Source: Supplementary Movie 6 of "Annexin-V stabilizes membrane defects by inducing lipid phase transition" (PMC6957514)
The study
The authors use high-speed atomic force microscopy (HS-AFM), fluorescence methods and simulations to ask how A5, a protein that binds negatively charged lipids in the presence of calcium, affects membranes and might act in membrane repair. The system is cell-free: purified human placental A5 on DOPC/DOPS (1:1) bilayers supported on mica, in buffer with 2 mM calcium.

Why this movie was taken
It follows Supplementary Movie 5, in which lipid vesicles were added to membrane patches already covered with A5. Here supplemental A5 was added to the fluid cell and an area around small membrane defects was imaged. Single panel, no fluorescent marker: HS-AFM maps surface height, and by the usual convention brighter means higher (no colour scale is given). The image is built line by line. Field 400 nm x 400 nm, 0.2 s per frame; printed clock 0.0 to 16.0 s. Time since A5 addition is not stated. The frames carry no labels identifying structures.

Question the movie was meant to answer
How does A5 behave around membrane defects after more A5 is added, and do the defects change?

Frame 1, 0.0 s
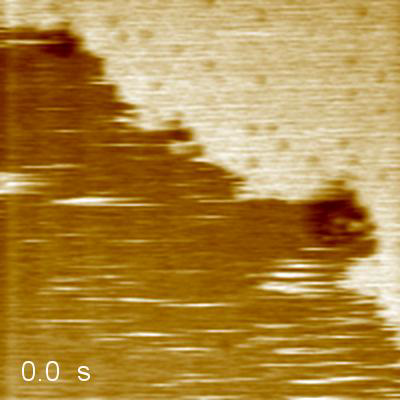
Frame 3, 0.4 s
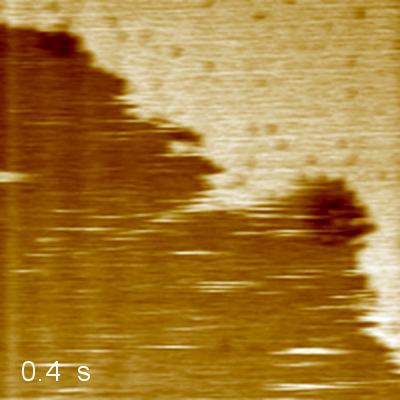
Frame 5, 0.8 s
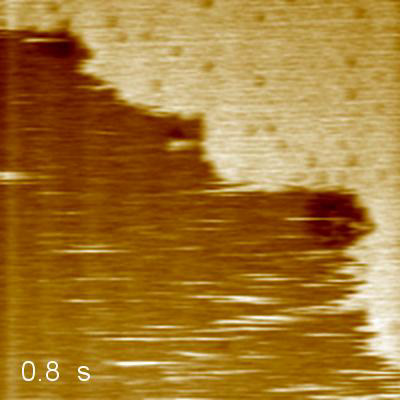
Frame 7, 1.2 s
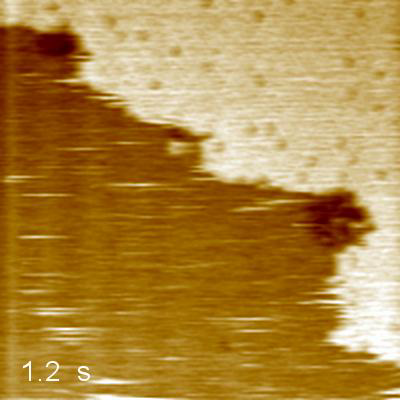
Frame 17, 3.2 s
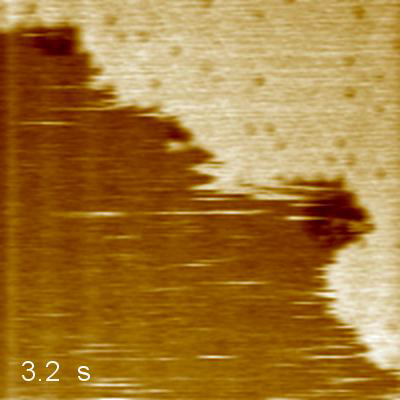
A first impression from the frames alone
Loose A5 patches keep forming at the same spot on the larger defect's lower rim. Seen: dense, streaked, incompletely filled tall patches lie on nearly the same strip beside the hole at 0.0 s, 7.2 s, 12.4 s and 15.0-15.4 s, with heavy streaks near it at 5.0 s. Each was lost or much reduced within a few tenths of a second. The notes treat these as separate events; the shared place is the new point. Inference: the bilayer rim may favour brief A5 capture (curved or PS-rich edge lipid, or slower diffusion against a barrier), yet the patch does not mature. That would be a local, unstable affinity of A5 for a hole edge. Alternatively, the concave corner between two lattice fronts simply gives mobile A5 more neighbours.

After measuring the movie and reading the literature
Brief annexin patches are not hole-specific
Short-lived patches of the membrane-binding protein annexin-V do recur beside one hole in a membrane, but they are just as common along the same side of the protein crystal away from the hole, so this movie gives no evidence that the hole's rim attracts them.

Limits first: this is one hole over 16 s; the movie cannot test cause; and against two of three comparison stretches the hole side is more active.

Annexin-V (A5) here is either a tall crystal or mobile molecules that the line scan catches as streaks. The question is whether brief tall patches prefer the larger hole's lower rim.

The patches recur. In the strip below the hole, tall occupancy beyond the usual front exceeded 0.25 in 10 of 81 frames, including 7.2, 12.4, 15.0 and 15.4 s, in an image steady to 0.2 px. In 10 of 11 frames examined at most 16% remained 0.2 s later, and 63-100% of the excess was joined to the crystal. Most are better called excursions of the front than separate patches on a rim.

The decisive test is the one the reader asked for. Matched for distance from crystal and for local concavity, occupancy beside the hole equals that of the right-hand front away from the hole in 7 of 7 comparable cells, for example 0.174 against 0.176, and persistence is alike. Occupancy rises with concavity at every site, so local geometry may matter, with or without a hole.

Evidence the other way: the hole side exceeds the arc by 0.044 and the upper diagonal by 0.068, both intervals above zero, and it has the heaviest tail of large bursts. The first follows a gradient across the whole frame, present even far from crystal; its cause is untested. The tail belongs to a spot chosen after looking. A small effect would escape: artificial patches in 8 frames were detected, in 4 not.

Two other movies can test rims. In Movie 1, pooled occupancy at matched crystal distance falls toward the free rim, though the bottom sector is flat and one far band rises slightly. In Movie 5, ticks line the left rims of three isolated holes and almost never the right. That points to scanning (inference), a risk an earlier A5 study names for streaks. Movie 7's hole is enclosed by crystal; Movies 2-4 were not opened.

The paper says A5 rearranged at lattice borders or moved around small defects without bridging them. Fig. 7c shows the 0.0 s patch with an arrow across it, and Fig. 2 gives border dwell times of about 0.5 s. Recurrence is not mapped, but what is seen fits reported border dynamics.

Conclusion: recurrence seen; preference for the hole not supported; a heavier tail beside it remains possible and unproven.

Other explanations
1. Hole-rim affinity (PS-rich or curved edge): about 6%. For: points (a)-(c) above. Against: match with the right front; no rise toward the rim at 10-20 nm from lattice (0.106 at 0-8 nm, 0.13-0.16 farther out). In Movie 1, pooled over the patch, occupancy 10-20 nm from lattice falls from 0.077 (60-120 nm from rim) to 0.032 (10-18 nm). Counter-evidence inside Movie 1: the bottom sector is flat (0.05-0.08), and at 20-35 nm the right and bottom sectors are slightly higher near the rim (0.006-0.009 v 0.002-0.003). The nearest rim bin may be biased by edge blur. The upper-left hole margin is quiet (0.011) but lies in a quiet part of the frame.
2. Concave corner gives more neighbours: about 12%, as a contributor and not hole-specific. For: occupancy rises with local lattice fraction at every site (hole, 10-20 nm: 0.095 to 0.200; right front 0.101 to 0.202). Residual distance within bins may contribute.
3. Tip or feedback effect at the rim itself: about 2% for this strip. Real in Movie 5: at three isolated holes ticks lie on left rims (about 0.02-0.07 once A5 is mobile), right rims 0-0.002. Cause inferred, and one-sidedness alone does not separate tip sweeping from feedback. In Movie 6 there is little excess directly left of the hole (0.045-0.055 within 12 nm, 0.028-0.042 beyond 20 nm).

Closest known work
PMC6957514 (source; passages, Figs 2 and 7 opened) is nearest: same movie, reports border rearrangement and A5 around the defect perimeter, and border kinetics on the same time scale. Left as new: only the matched occupancy comparison, a null result. PMC6255864 (passages opened): mobile A5 appears as fast-axis streaks, D about 0.8 um2/s; warns of tip parachuting and tip-induced movement; no hole edges in passages read. PMC6037701 (passages opened): A5 rolls membrane from free edges; different assay. PMC5696365 (abstract only): A4 recruited to wound edges in cells; different annexin and scale.

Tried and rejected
First segmentation misjudged lattice in the top rows; thresholds refitted in a check (lattice scored 0.999 tall). A check values away from the top rows are kept as supporting only. My first draft claimed bursts are as common along the rest of the crystal edge: too wide, since the upper diagonal is lower (0.058-0.093 in equal-area windows), so it is narrowed to the right front. Movie 5's apparent rim binding (about 0.03 near rims v 0.015 farther away) was not taken as rim affinity because it is on left rims only. Movie 7 was viewed, not measured. The burst tail was not given a corrected p value, because the spot was chosen post hoc and windows overlap.

